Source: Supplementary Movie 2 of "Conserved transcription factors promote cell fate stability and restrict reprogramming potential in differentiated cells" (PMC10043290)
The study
The authors use siRNA knockdown to look for transcription factors that affect how readily differentiated cells, such as fibroblasts, can be reprogrammed into other cell types, including heart muscle-like cells. Four factors studied together are ATF7IP, JUNB, SP7 and ZNF207 ("AJSZ").

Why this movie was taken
It is the control (siControl, a negative-control siRNA) of a pair, the other being cells given siRNAs against AJSZ. The cells are human iPSC-derived ventricular-like cardiomyocytes at day 28, not reprogrammed fibroblasts. They are loaded with Fluo-4, a dye that becomes brighter when calcium inside the cell rises. Single greyscale panel, 222 by 244 pixels, with no labels, clock or scale bar in the frames shown. The methods give widefield-type automated imaging on an ImageXpress Micro XLS at 100 Hz for 5 s (excitation 485 nm, emission 525 nm), which fits the 500 frames (10 ms apart). Scale not stated.

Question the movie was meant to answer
What does the calcium signal in these control cardiomyocytes do over time, as a reference for the knockdown cells?

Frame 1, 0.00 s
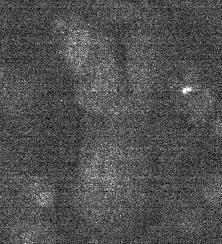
These human iPSC-derived ventricular-like cardiomyocytes appear to be between beats, with cytosolic calcium low: Fluo-4 gives only a dim glow, barely above camera noise, in broad patches that are probably single cells or small clusters. One frame cannot prove rest, since unequal dye loading or cell thickness could also make some patches brighter; a later rise would settle it. The one compact, intense spot is far smaller than the cell patches and may be trapped dye or a dying cell, so I would not read it as a calcium release.

In cardiomyocytes generally, an action potential opens L-type calcium channels, and the entering calcium triggers ryanodine receptors to release more from the sarcoplasmic reticulum. Calcium then binds troponin C and allows contraction. SERCA pumps it back into the store and the sodium-calcium exchanger expels it, so the cell relaxes. iPSC-derived cells often fire spontaneously, and gap junctions can synchronise neighbours. Their stores and membrane system are usually less mature than in adult ventricle, which tends to slow both rise and decay.

With the negative-control siRNA, the AJSZ factors should remain at their normal levels. The recording therefore asks how often, how fast and how synchronously calcium rises and clears, as the reference for AJSZ knockdown.

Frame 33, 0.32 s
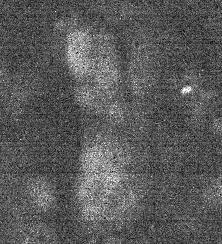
The connected central cells have fired one calcium transient and cleared most of it, confirming that they began between beats. Fluo-4 rises a little until about 0.11 s, jumps to half its peak at about 0.12 s, then falls; about a quarter of the rise still remains in the main groups at 0.32 s, so removal is not finished. Part of the earliest rise is illumination, since the whole field, empty areas included, is dimmer in the first frame. The rest may be calcium entry or store leak before threshold. The jump fits calcium-triggered release through ryanodine receptors, and the slower fall fits SERCA and exchanger removal. Clipping at the brightest moment hides the true peak.

The upper and lower cell groups rise within about 10 ms of each other with no clear travelling front, so they are probably coupled by gap junctions. The cell beside the upper group peaks lower and returns sooner. The lower side patch does not join, so it may be uncoupled, quiescent or not a cardiomyocyte. The compact spot stays constant, supporting trapped dye or debris.

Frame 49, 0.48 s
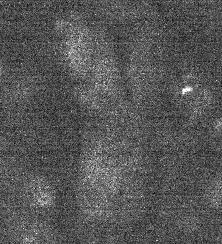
The coupled cardiomyocytes are still clearing calcium from the same beat, now in a slow tail. Fluo-4 dims gradually in both the upper and lower groups, mostly by about 0.43 s, then changes little up to 0.48 s, with no new upstroke.

A fast fall followed by a slow tail is expected when pumping weakens as free calcium drops. SERCA probably still does much of the work, with the sodium-calcium exchanger exporting the rest, while calcium coming off troponin and other buffers, and off the dye itself, prolongs the tail. This movie cannot separate these contributions.

Both groups decline together, while the side cell is already at rest, so removal is not equally fast in every cell. The lower side patch holds its glow throughout, which supports its not taking part in this beat. Low calcium should now favour relaxation and store refilling, though neither is measured here.

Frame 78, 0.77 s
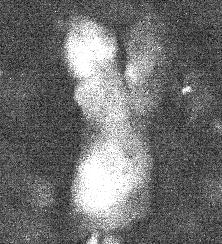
The coupled cardiomyocytes fire a second calcium transient, so the group is beating repeatedly. The half-rise points, near 0.12 and 0.74 s, are about 0.62 s apart, or roughly 97 beats per minute if that interval holds. The beating is probably spontaneous, as no pacing is described.

The side cell begins to rise first: its calcium climbs from about 0.58 s, more than 0.1 s before the jump, most strongly at the tip facing the upper group. The bridge and the lower group follow only in the last tens of milliseconds. This order fits a slow diastolic rise in the side cell, from store leak or calcium entry, that comes before the shared action potential. It makes that cell a candidate pacemaker, but voltage is not recorded.

Both groups and the cells bridging them then light up together, with no resolvable front, which supports electrical coupling. A second strong release implies that the stores refilled enough between beats. The side cell is again weaker, from less release, less dye or thinner cytoplasm, while the lower side patch misses a second beat.

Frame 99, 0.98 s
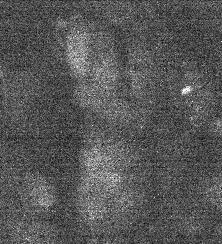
The coupled cardiomyocytes are clearing calcium from their second beat, following much the same course as the first. Fluo-4 stays near its peak to about 0.80 s, falls steeply through 0.84 and 0.88 s, then slows from 0.91 s and ends slightly above rest at 0.98 s. The short plateau probably means that release still offsets removal, though clipping could hide an earlier decline. Similar decay on two beats suggests that calcium removal, probably mainly by SERCA, is keeping pace with this rhythm.

Small cells just below the lower group fade with the two groups, so the active network probably extends further. The side cell clears faster: its transient lasts about 0.09 s at half height and falls to a tenth of its own peak within about 0.14 s of the upstroke, against more than 0.2 s in the lower group. Because this is relative to its own peak, a smaller transient alone does not explain it; shorter release or faster removal could. The flank of the lower group on the same side is equally brief. The upper group's outer part stays brightest, as it tends to be at rest, so more dye or thicker cytoplasm contributes. The lower side patch remains steady through a second full beat.

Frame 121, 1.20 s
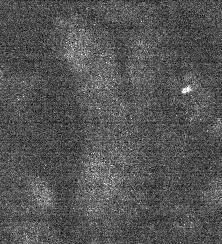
The coupled cardiomyocytes finish clearing calcium from their second beat and settle into diastole, the resting phase between beats. Fluo-4 fades slowly in both the upper and lower groups until about 1.13 s, then stays nearly level to 1.20 s, with no new upstroke. Both beats therefore needed roughly 0.4 s from upstroke to return near baseline, so this pair gives no sign that calcium is building up in the cytosol at this rate.

At this low level, SERCA uptake and exchanger export probably almost balance leak and entry in the main groups, leaving little net change while stores refill and release channels recover. The cell beside the upper group is the exception: it starts to brighten at about 1.20 s while the groups stay level. That is about 0.15 s before the next upstroke is due, the same stage at which it began rising before the second beat, so it may be the start of another foot if it persists. If the 0.62 s interval holds, the next upstroke should come near 1.35 s. The lower side patch remains steady.

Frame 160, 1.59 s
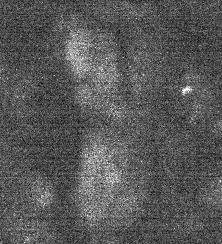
The coupled cardiomyocytes fire a third calcium transient and are well into clearing it. The upstroke reaches half height near 1.38 s, about 0.64 s after the second, so two successive intervals nearly match and the rhythm so far looks regular. This suggests a stable pacemaking source.

The side cell is again ahead. Its brightening at 1.20 s persists, strengthens at its tip by about 1.31 s, and is joined by the bridge, where brief local spots appear near 1.25 s, and then by the lower group's near flank. Such spots could be local store release, but voltage and release sites are not resolved.

Both main groups remain very bright at 1.46 s, then dim sharply by 1.52 s, with roughly a quarter of the rise left at 1.59 s. The side cell is already fading at 1.46 s; clipping hides any early decline in the groups. The lower group's lower fringe is dim at the upstroke and fills some 30 ms later. Small cells below the lower group light and fade with this beat, strengthening the case that they belong to the coupled network. The lower side patch misses a third beat, so it is functionally outside that network.

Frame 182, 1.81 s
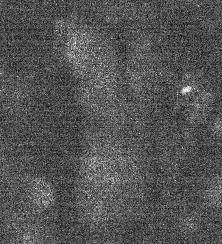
The coupled cardiomyocytes complete the slow tail of their third beat and enter diastole. Fluo-4 fades in parallel in the upper and lower groups until about 1.74 s, then changes little to 1.81 s, with no new upstroke. Return again takes roughly 0.4 s from the upstroke, so three beats now show similar clearance. Calcium removal, probably mostly by SERCA with help from the sodium-calcium exchanger, therefore seems to keep up with release, and the cytosol shows no obvious beat-to-beat build-up.

As the lower group fades, the lower side patch comes to look brighter than it, although the patch itself barely changes. More dye, a rounder, thicker cell or higher resting calcium could explain this, and a single-wavelength dye cannot separate them. If the rhythm holds, the fourth upstroke should come around 2.0 s.

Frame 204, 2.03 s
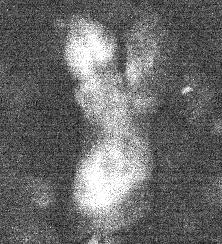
The coupled cardiomyocytes fire a fourth calcium transient, with half the rise reached near 2.02 s. Its interval from the third beat is about 0.64 s, so the rhythm holds. The side cell starts brightening at about 1.85 s and is clearly raised by 1.95 s, while the upper group is still at rest; the bridge and the lower group's near flank rise only just before the jump. This is now the third beat in which the side cell visibly leads, which makes it or tissue close to it a plausible pacemaker site, though without voltage that remains a guess.

Both groups, the bridge and the small cells below then rise within about 10 ms of one another, again fitting gap-junction coupling, but the lower group's lower fringe is still dim at 2.03 s. Fluo-4 is now brightest toward the lower end of the lower group, whereas at rest its upper part was at least as bright. Dye load or thickness alone therefore does not easily explain the pattern, and calcium release or its timing probably differs among these cells. The lower side patch misses a fourth beat.

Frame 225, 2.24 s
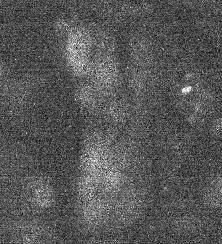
The coupled cardiomyocytes complete the rise of their fourth beat and clear most of its calcium. Fluo-4 still climbs from 2.03 to 2.06 s in the lower group, bridge and small cells below, so the previous frame caught the upstroke unfinished. The lower group's lower fringe fills by 2.06-2.10 s, while the flank nearest the side cell is already fading. The two start close together: the fringe reaches half its rise only about 10 ms after the flank, but needs about 30 ms more to approach its peak. Slower or more scattered release there therefore fits better than a long conduction delay, although contraction shifting the cells could contribute.

Calcium then falls steeply between 2.10 and 2.17 s and more slowly to 2.24 s, again probably as SERCA uptake outpaces waning release and then weakens as calcium drops. The side cell nears rest first, as before. The lower group's lower end loses its peak advantage during decay, supporting a larger transient there rather than just more dye. The lower side patch stays steady.

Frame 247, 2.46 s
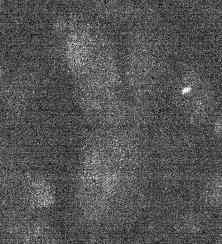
The coupled cardiomyocytes finish the slow tail of their fourth beat and return to diastole. Fluo-4 fades in parallel in the upper and lower groups until about 2.39 s, then stays nearly level to 2.46 s, with no new upstroke. Clearance again takes roughly 0.4 s from the upstroke, so four beats give no sign of calcium accumulating in the cytosol. Uptake by SERCA and export by the exchanger probably now almost balance leak and entry.

The lower end of the lower group, brightest near the peak, is now dimmer than that group's centre. This again points to a proportionally larger calcium swing there, though changing cell shape during the beat could add to it. The side cell's tip brightens locally at 2.40-2.42 s and dims within about 40 ms while the rest of that cell stays near rest. It is the same spot that leads the rise before beats, so a small store release is possible, but it does not trigger a beat. The lower side patch stays steady and outshines the lower group as that group rests. At the same rhythm, the fifth upstroke should come near 2.65 s.

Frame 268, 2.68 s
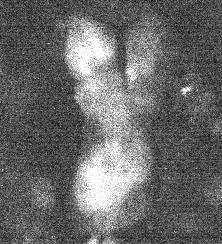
The coupled cardiomyocytes fire a fifth calcium transient, with half the rise reached near 2.66 s. The four intervals so far lie between 0.62 and 0.65 s, averaging about 0.63 s or roughly 95 beats per minute, so there is no sign of slowing.

The two main groups hold diastolic calcium until just before the jump, but the side cell does not. Its tip brightens from about 2.48 s and is clearly raised at 2.52 s, the rest of that cell follows, and the bridge and the lower group's near flank join between about 2.56 and 2.64 s. This spread from one place again fits a slow rise, from store leak or calcium entry, that starts in or near the side cell before threshold. Calcium-triggered release through ryanodine receptors probably drives the jump that follows.

The side cell's tip exceeds the rest of that cell at the peak, so its calcium or its dye is unevenly distributed. The lower group's fringe is again dim while its main body is bright, as at 2.03 s, which supports delayed or weaker release there. The lower side patch does not rise, missing a fifth beat.

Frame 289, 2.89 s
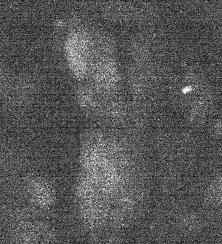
The coupled cardiomyocytes finish the rise of their fifth beat, then clear most of its calcium. Fluo-4 still climbs to 2.71 s in both groups and the bridge. The lower group's lower fringe fills in by 2.71-2.75 s, as its upper inner side begins to fade. This repeats the fourth beat and favours delayed over merely weaker release there, perhaps from late activation or slow spread of release into that part, though contraction could also move bright cytoplasm into it.

Calcium falls steeply from 2.75 to 2.82 s, then more slowly to 2.89 s, probably as release ends and SERCA uptake dominates, then weakens as calcium drops. The side cell is again nearly at rest first, by about 2.82 s. As the bridge dims, it resolves into at least two brighter spots at 2.79 s, so it probably contains several cells or thicker regions. The small cells below the lower group fade with the network, while the lower side patch again stays steady.

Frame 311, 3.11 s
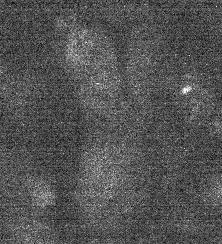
The coupled cardiomyocytes complete the slow tail of their fifth beat and return to diastole. Fluo-4 fades in both the upper and lower groups until about 3.04 s, then changes little to 3.11 s, with no new upstroke. Return again takes roughly 0.4 s from the upstroke, so five beats show no obvious build-up of cytosolic calcium. SERCA uptake and exchanger export probably now nearly balance leak and entry, while the stores stay loaded for the next release.

The outer part of the upper group, still clearly brighter than its inner part at 2.89 s, ends only modestly brighter. More dye or thickness there can explain the brighter rest, but its tail is also slower in proportion: it takes about 90 ms to fall from some 40% to 12% of its rise, against about 60 ms in the lower group's lower body. Removal is therefore probably somewhat slower there, or release longer. The side cell looks slightly clearer at 3.11 s, though only a little above its usual flicker. The lower side patch stays steady. At a 0.63 s cycle, the sixth upstroke should come near 3.3 s.

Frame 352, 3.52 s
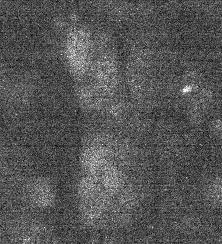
The coupled cardiomyocytes fire a sixth calcium transient and clear most of it. The upstroke reaches half height near 3.28 s, as the steady 0.63 s cycle predicted, supporting a stable pacemaking source.

The side cell brightens by 3.18 s, first at its tip, and stays brighter at 3.25 s, when the lower group also begins to rise. Its lead over the groups, roughly 0.1 s, matches the earlier beats and is probably calcium entry or store leak before threshold. The repetition strengthens the guess of a pacemaker in or near the side cell, though voltage is not recorded.

The lower group's lower fringe again fills late, as the flank nearest the side cell fades. The same order holds in every beat so far, which favours a consistent local slowness of release, although contraction could still contribute.

Calcium falls steeply by 3.45 s, then more slowly to 3.52 s, still above rest, consistent with SERCA-dominated removal weakening as calcium drops. The lower side patch misses a sixth beat.

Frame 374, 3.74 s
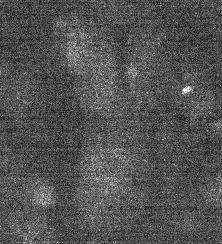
The coupled cardiomyocytes complete the slow tail of their sixth beat and return to diastole. Fluo-4 fades in parallel in the upper and lower groups until about 3.67 s, then stays nearly level to 3.74 s. Clearance again takes roughly 0.4 s from the upstroke, so six beats give no sign of calcium building up in the cytosol. SERCA uptake and exchanger export probably now nearly balance leak and entry.

The side cell, otherwise near rest, brightens in a small region at its tip facing the upper group, faintly by 3.70 s and more clearly at 3.74 s, while neither main group rises. The same spot flashed at 2.42 s and leads the rise before beats, so chance is unlikely, and a local store release is plausible. In sinoatrial cells, local releases of this kind in diastole drive exchanger current that speeds depolarisation (PMC5612473); whether that happens here is a guess. The next upstroke is due near 3.9 s. The lower side patch stays steady.

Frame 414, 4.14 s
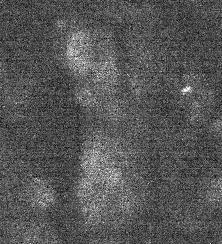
The coupled cardiomyocytes fire a seventh calcium transient and clear most of it. The upstroke reaches half height near 3.91 s, as the 0.63 s cycle predicted, so the pacemaking source has held its rhythm throughout.

The activity that began in the side cell builds towards this beat. Its tip dims after 3.75 s, a second small site just below it, where that cell meets the bridge, flashes at about 3.79 s, and by 3.84-3.86 s the tip, the rest of the side cell, the bridge and the lower group's near flank are all raised while the upper group stays at rest. Successive local releases that end in a shared rise fit a pacemaker region here, but slow calcium entry through a depolarising membrane would look similar, and voltage is not recorded.

The lower group's fringe is dim at the upstroke and has filled by 4.01 s as the near flank fades. Its repetition on every beat strengthens the case for slower local release, though contraction could contribute.

Calcium falls steeply by 4.07 s and more slowly to 4.14 s, still above rest, consistent with earlier SERCA-dominated removal. The lower side patch misses a seventh beat.

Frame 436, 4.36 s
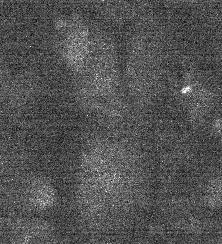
The coupled cardiomyocytes complete the slow tail of their seventh beat and return to diastole. Fluo-4 fades in parallel in the upper and lower groups until about 4.29 s, then stays nearly level to 4.36 s, with no new upstroke. Clearance again takes roughly 0.4 s from the upstroke, so seven beats give no sign of calcium building up in the cytosol. SERCA uptake and exchanger export probably now almost balance leak and entry.

As calcium falls, the lower group's lower end loses its signal and leaves a diffuse glow centred higher up, again fitting a proportionally larger calcium swing at that end. Relaxation of the cells could add to this redistribution, but the blurred edges do not allow motion to be measured.

The side cell's tip brightens at about 4.28-4.33 s and dims by 4.36 s. It is smaller than the event at 3.74 s but at the same spot and again about 0.2 s before a beat is due, so it is probably another brief local rise rather than a sustained foot. The lower side patch stays steady. At the 0.63 s cycle, the eighth upstroke should come near 4.5 s.

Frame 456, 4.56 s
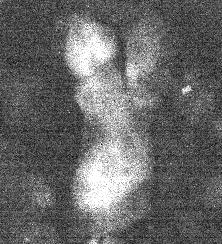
The coupled cardiomyocytes fire an eighth calcium transient, reaching half height near 4.54 s. All seven intervals lie between about 0.62 and 0.65 s, so the pacemaking source shows no detectable drift. That small beat-to-beat variation is more like a spontaneous rhythm than fixed external pacing.

The groups stay in diastole until the last tens of milliseconds, but the side cell's tip is raised by about 4.42 s and climbs, with the rest of that cell following by 4.49 s and the bridge and lower group by 4.53 s. The side cell therefore leads again, probably through calcium entry or store leak before threshold, and remains the best pacemaker candidate in view; a source nearby or outside the field is still possible.

Ryanodine receptor release probably drives the jump that follows. The lower group's lower body is already intense at 4.56 s while its fringe is much dimmer, matching the start of earlier beats; whether it fills in late again is not yet visible. The lower side patch misses an eighth beat.

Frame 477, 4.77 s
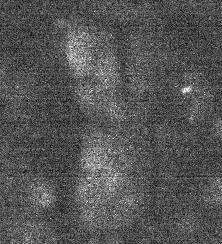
The coupled cardiomyocytes finish the rise of their eighth beat and clear most of its calcium. Fluo-4 climbs to 4.59 s in both groups and the bridge. The lower group's fringe fills in mainly by 4.63 s, while the flank nearest the side cell is already fading. This answers the open question: the late filling recurs on this beat as on all the others. The fringe also keeps well over half its signal to 4.67 s, when the flank has lost most of its own, which favours slower and longer calcium release there, though contraction could still carry bright cytoplasm into it.

Calcium falls steeply from 4.63 to 4.70 s, then more slowly to 4.77 s, still above rest. Removal is probably led by SERCA and weakens as free calcium drops. The side cell is again nearly at rest first, by about 4.70 s, and the dimming bridge separates into the same two spots as in the fifth beat. The lower side patch stays steady.

At a 0.63 s cycle, the next upstroke would come near 5.2 s, after the recording ends, so this is probably its last beat.

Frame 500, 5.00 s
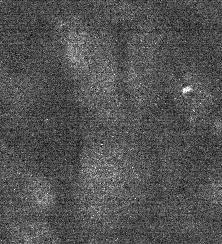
The coupled cardiomyocytes complete the slow tail of their eighth beat, and the recording ends with the main groups in diastole. Fluo-4 fades in parallel in the upper and lower groups until about 4.92 s, then stays nearly level to 5.00 s, with no new upstroke. Return again takes roughly 0.4 s, so SERCA uptake and exchanger export probably keep pace with release to the end. A small patch in the lower group looks brighter only at 4.96 s, too briefly to call a local release. The side cell's tip brightens from about 4.96 s, some 0.2 s before a ninth beat would be due, as it did before earlier beats.

As a reference for AJSZ knockdown, these control cells show eight regular transients about 0.63 s apart, each with an abrupt rise, a fast fall and a slow tail, and no visible build-up of resting calcium. The side cell's early rise and the lower group's late-filling fringe mean that coupling does not make the cells identical in timing. The lower side patch never joins. Clipped peaks and uncalibrated dye prevent this movie from giving true calcium amplitudes, and it cannot by itself show what AJSZ do.

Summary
These human iPSC-derived ventricular-like cardiomyocytes form a coupled, rhythmically beating network. In cardiomyocytes generally, calcium entering during the action potential triggers larger release from the sarcoplasmic reticulum through ryanodine receptors. SERCA then refills the store and the sodium-calcium exchanger exports the rest. This movie shows only the resulting cytosolic calcium, through Fluo-4.

The network fires eight transients, with half-rises near 0.12, 0.74, 1.38, 2.02, 2.66, 3.28, 3.91 and 4.54 s. The cycle is about 0.63 s (0.62-0.65 s), or 95 beats per minute. The rhythm is probably spontaneous, since no pacing is described and the intervals vary slightly. Each beat rises abruptly, lasts about 0.09-0.15 s at half height, falls steeply within about 0.2 s, then trails off and nears baseline by about 0.4 s. The side cell rises slowly before each jump; the upper and lower groups, the bridge and the small cells below then fire within about 10 ms of one another, probably through gap junctions. Signal between beats returns to nearly the same level each time, apart from a slight fade that fits bleaching, so removal appears to balance release. One patch beside the lower group never joins.

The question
The control cells' calcium rises and clears in a regular, repeated and nearly synchronous way. The movie answers this clearly for timing and general shape. The kymograph shows eight evenly spaced transients of similar duration in the lower group, separated by dim diastolic intervals. The frames at 0.11-0.16 s and 4.53-4.56 s bracket the first and last upstrokes, and 4.63-5.00 s shows a full decline.

It answers only partly for size and speed: peaks in the brightest cells are clipped and Fluo-4 is uncalibrated, so true amplitude, time to peak and decay constants cannot be read there. One small field over 5 s cannot show how typical these cells are. The paired knockdown movie also beats about every 0.63 s, with half-height durations of about 0.12-0.16 s, but one field each cannot establish whether AJSZ matter.

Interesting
1. The side cell leads. Before every later beat its calcium climbs for about 0.06-0.19 s, most at its tip, while the bridge follows by tens of milliseconds and the upper group hardly at all; small spots at or near the tip also flash earlier in diastole, as at 2.42, 3.74 and 3.79 s. I am fairly sure of the order, less of the cause. It could be a pacemaker region; in sinoatrial cells, local diastolic releases speed depolarisation through the exchanger (PMC5612473). It could also merely leak calcium early, or the source could lie outside the field. Voltage imaging, ablating that cell, or blocking ryanodine receptors could test it.

2. The cells do not share one time course. The side cell and the near flank of the lower group have brief transients, about 0.09 s at half height, while the lower group's fringe lasts about 0.145 s and fills late in all eight beats. The fringe reaches half its rise only about 10 ms after the flank but nears its peak about 30 ms later, so slow or sparse release fits better than a long conduction delay. I am fairly sure of the pattern; contraction or out-of-focus light may contribute. Fast voltage and calcium imaging with a contraction blocker would test it.

3. The lower side patch misses all eight beats. I am fairly sure it does not follow the network, but it may be uncoupled, quiescent or not a cardiomyocyte. Staining for troponin T and connexin 43, plus local stimulation, would distinguish these.

